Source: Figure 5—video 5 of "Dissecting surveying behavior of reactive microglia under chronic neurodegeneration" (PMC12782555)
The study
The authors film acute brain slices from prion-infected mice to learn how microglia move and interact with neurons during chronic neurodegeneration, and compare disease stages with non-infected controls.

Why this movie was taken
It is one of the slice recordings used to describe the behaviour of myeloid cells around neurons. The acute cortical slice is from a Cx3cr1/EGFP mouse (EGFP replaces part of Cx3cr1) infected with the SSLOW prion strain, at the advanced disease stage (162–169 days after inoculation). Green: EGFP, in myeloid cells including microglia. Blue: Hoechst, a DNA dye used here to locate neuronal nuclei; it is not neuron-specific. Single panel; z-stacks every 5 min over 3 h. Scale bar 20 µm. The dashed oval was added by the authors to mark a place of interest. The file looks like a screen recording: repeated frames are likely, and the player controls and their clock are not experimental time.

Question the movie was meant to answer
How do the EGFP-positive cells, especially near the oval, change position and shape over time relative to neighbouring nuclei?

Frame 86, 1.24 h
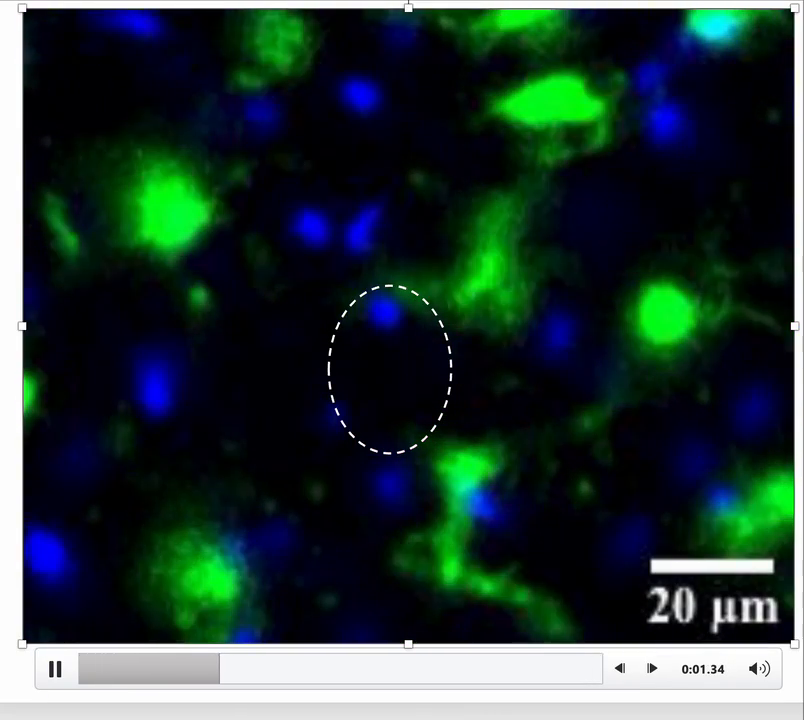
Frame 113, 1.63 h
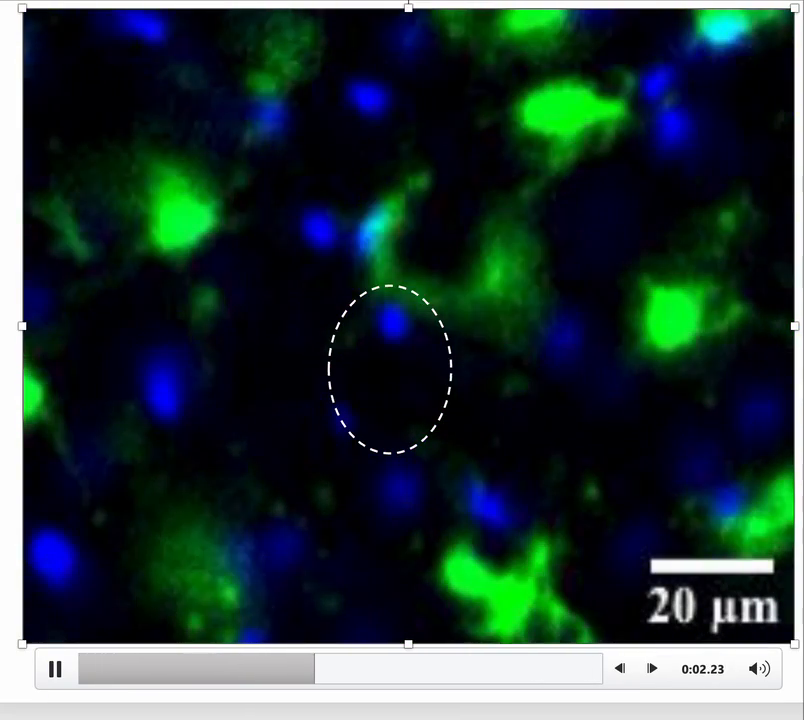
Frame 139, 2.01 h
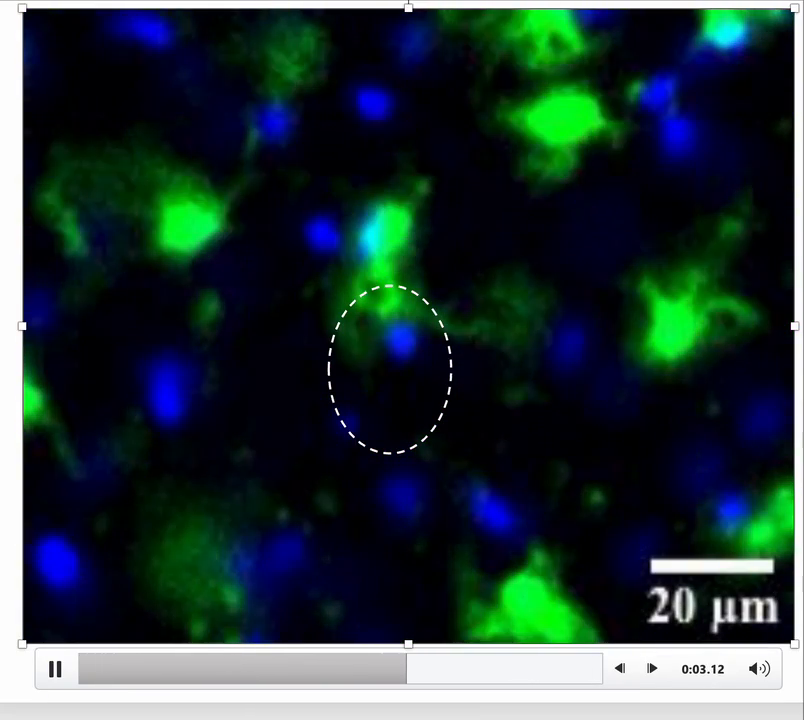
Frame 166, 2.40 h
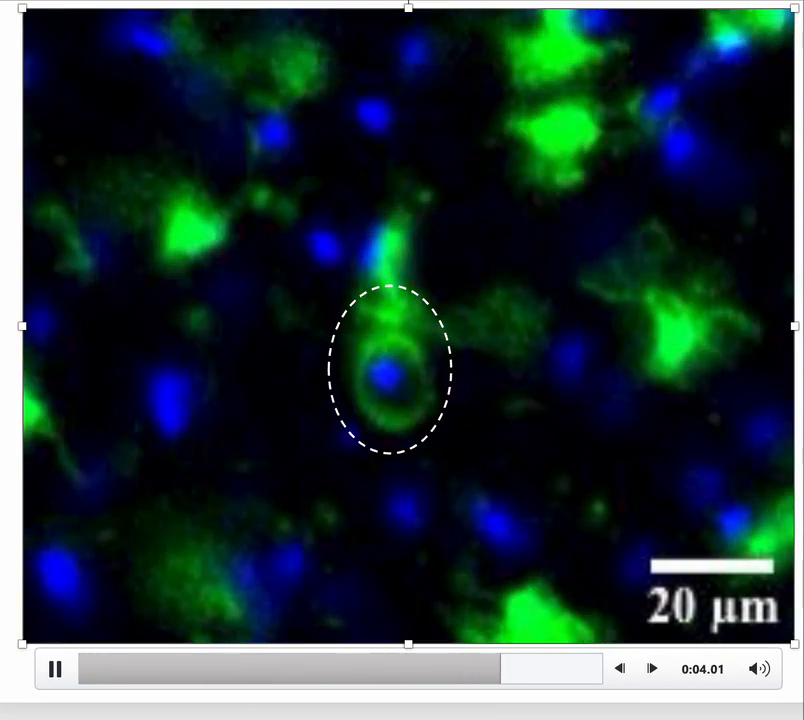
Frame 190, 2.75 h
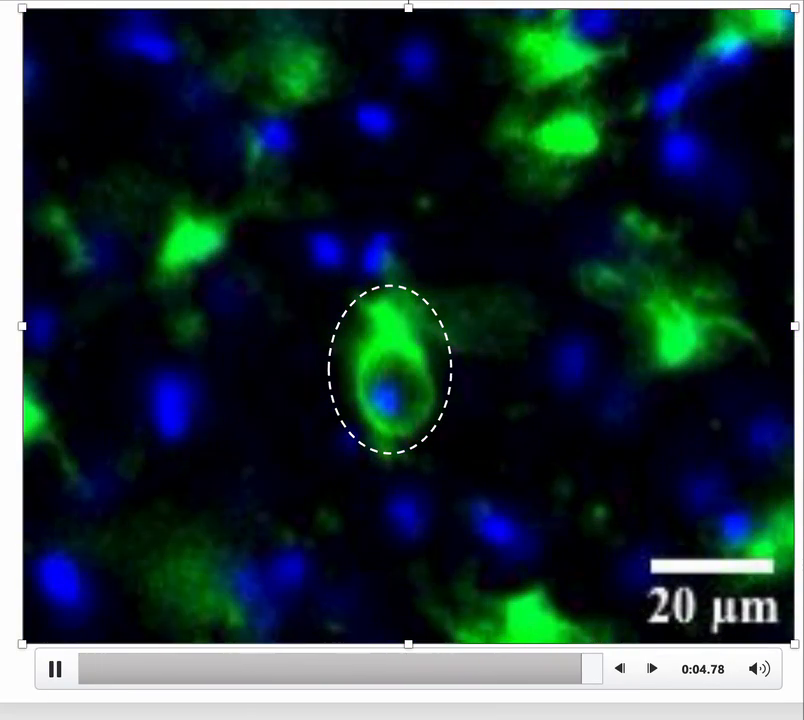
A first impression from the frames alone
Body relocation follows reach, hold, then fast cytoplasm transfer in two cells and three moves. Seen: the lower-edge cell extends an arm by 1.11 h, holds it, then drains its old soma into it by about 1.63-1.79 h. The bent cell lines the paired nucleus at about 1.62 h and pours its cytoplasm there by 1.79-1.88 h. It then sends arms around the oval's nucleus (2.14-2.39 h) and moves most of its body there by about 2.65 h. Only the longest step varies; the order is the same each time. Inference: reactive microglia may use a saltatory mode in which a stable contact licenses body transfer, rather than continuous crawling, so surveying by process and by soma would be two phases of one behaviour. The repetition in neighbouring cells makes it more than a single anecdote, though still one slice.

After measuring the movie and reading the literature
Microglia reach first, then shift their bodies
In prion-infected brain slices, two immune cells filmed here send out an arm and later shift their bulk into it, an order the source paper already describes; a long wait before a fast shift was clear in only 3 of 7 cells tracked, and nothing shows that a steady contact permits the move.

Two neighbouring cells send out an arm and then shift their bulk into it, in 3 of 3 moves. The stronger reading, that a stable contact licenses a fast transfer, is not supported, and the best test of it was inconclusive.

That test comes first. New contacts of 15 min or more at stained nuclei were followed by the cell body in 9 of 21 cases in five infected movies, against 18 of 86 at places without a nucleus. This leans toward the idea, but one movie carries it, the control spots overlap, and the detector missed the two known contacts in the main movie. A second test asked whether the arm marks the landing place ahead of time. In 7 cells, 22 of 27 large steps landed where green already exceeded at least 94% of control places 5 min before, but only 9 of 27 at 20 min and 8 of 27 at 30 min. A long lead is therefore not general.

In the movie itself, the first reader's hours count idle screen recording; only 45 distinct images exist. The lower cell's bright body stays put from 40 to 65 min, but it is already fading and the whole cell's centroid keeps advancing. Its arm settles about 15 um from the nearest stained nucleus, the one beside its old body. The bent cell's first move has almost no hold: after a second touch at 95 min, bulk transfer begins 5 min later. Its second move, around the oval's nucleus, is the best reach-then-transfer case, though that nucleus moves several micrometres too.

Elsewhere, Figure 4 videos 1 and 3 show long dwells and late runs, while cells in videos 2 and 4 move more continuously. Clear stop-and-go was found in 3 of 7 tracked cells. In the one non-infected movie 11 of 14 somas stayed still.

The simplest account is protrusion-led migration in which one arm wins, ranging from stop-and-go to continuous. Order and step size are seen; mechanism is inferred. A deeper second cell might explain the faint patch at the bent cell's first site, and clipped green exaggerates dwell and jump.

The authors already state that movement begins with process extension followed by somal translocation, and Figure 5c is this bent cell. Figures 2 and 3 plot whole-recording speed and distance, not lag. Stop-and-go movement of microglia in slices is also in print. What is left is a measured lag and a fair contact test, which need raw 3D stacks.

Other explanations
1. Contact-licensed transfer (first reader). For: move 3, Fig 4 video 1, and 9 of 21 v 18 of 86 in a check. Against: move 1 ends at no visible nucleus, move 2 has almost no hold, and a check is uneven between movies and missed known cases. About 8%.

2. Different cells entering the imaged depth. For: a faint rounded patch stays at the bent cell's first site to the end, and imaging was 10X with 10 planes 2 um apart. Against: a continuous green bridge during handover, and loss at one site with gain at the other. About 10% for the first bent move, under 5% for the lower cell. Cannot be run on a projection.

3. Saturation and marker artefact: 5-11% of green pixels are clipped and the brightest point can switch lobes, so dwell and jump are exaggerated. Weakens 'hold' and 'fast', not the order; acts alongside the best explanation.

4. Drift or repeated frames: rejected as the cause; largest one-step drift 1.6 um, repeats removed.

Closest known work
Nearest: PMC12782555 (source; passages and Figs 2-5 opened). Same: process extension, then soma translocation, other arms retracting, pauses, and the same bent cell. Left as new: only a measured lag and any test of whether contact biases the chosen arm, neither settled here.
PMC3082564 (passages opened): microglia in rat hippocampal slice culture move slowly for long intervals with brief fast ones. Same stop-and-go; differs in no prion disease and, in the passages read, no link to arm contact.
PMC9674339 (passages opened): zebrafish microglia extend several branches and engulf one dying neuron at a time, with the centrosome moving into one branch. Same one-branch selection; differs because organelle and phagosome move, not the whole body.
PMC13365027 (passages opened): somatically mobile microglia in aged mice, same group; no reach-hold-transfer timing in the passages read.
PMC7250868 (passages opened): microglia around axotomized motoneurons in slices; no such timing in the passages read.
PMC12157537 (preprint of the source), PMC7490296 and PMC11790904 (two-step migration of neurons): search abstracts only.

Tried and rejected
CORRECTIONS to my first report: its '13 of 14' landing-place count left out Fig 4 video 4 and the bent cell; the full count is 22 of 27 at 5 min. It also called the 20-30 min preference strong in Fig 4 video 3, which the numbers do not support, and said that cell 1 of Fig 4 video 1 had its arm at the neurons for 80 min; the arm is seen for about the last 40.
Phase correlation on blue was biased late in the main movie, probably by the displaced oval nucleus; tracked nuclei were used. The brightest-point marker switches lobes, so it was read with the centroid. Scale-bar detection failed on Fig 4 video 4; the bar was read from the sheet, so its distances are approximate. The contact test missed the pair and oval contacts, so it is reported as inconclusive. A lag distribution with random pairing was not done: too few cells, clipped projections. 3D tracking is not possible from these files.

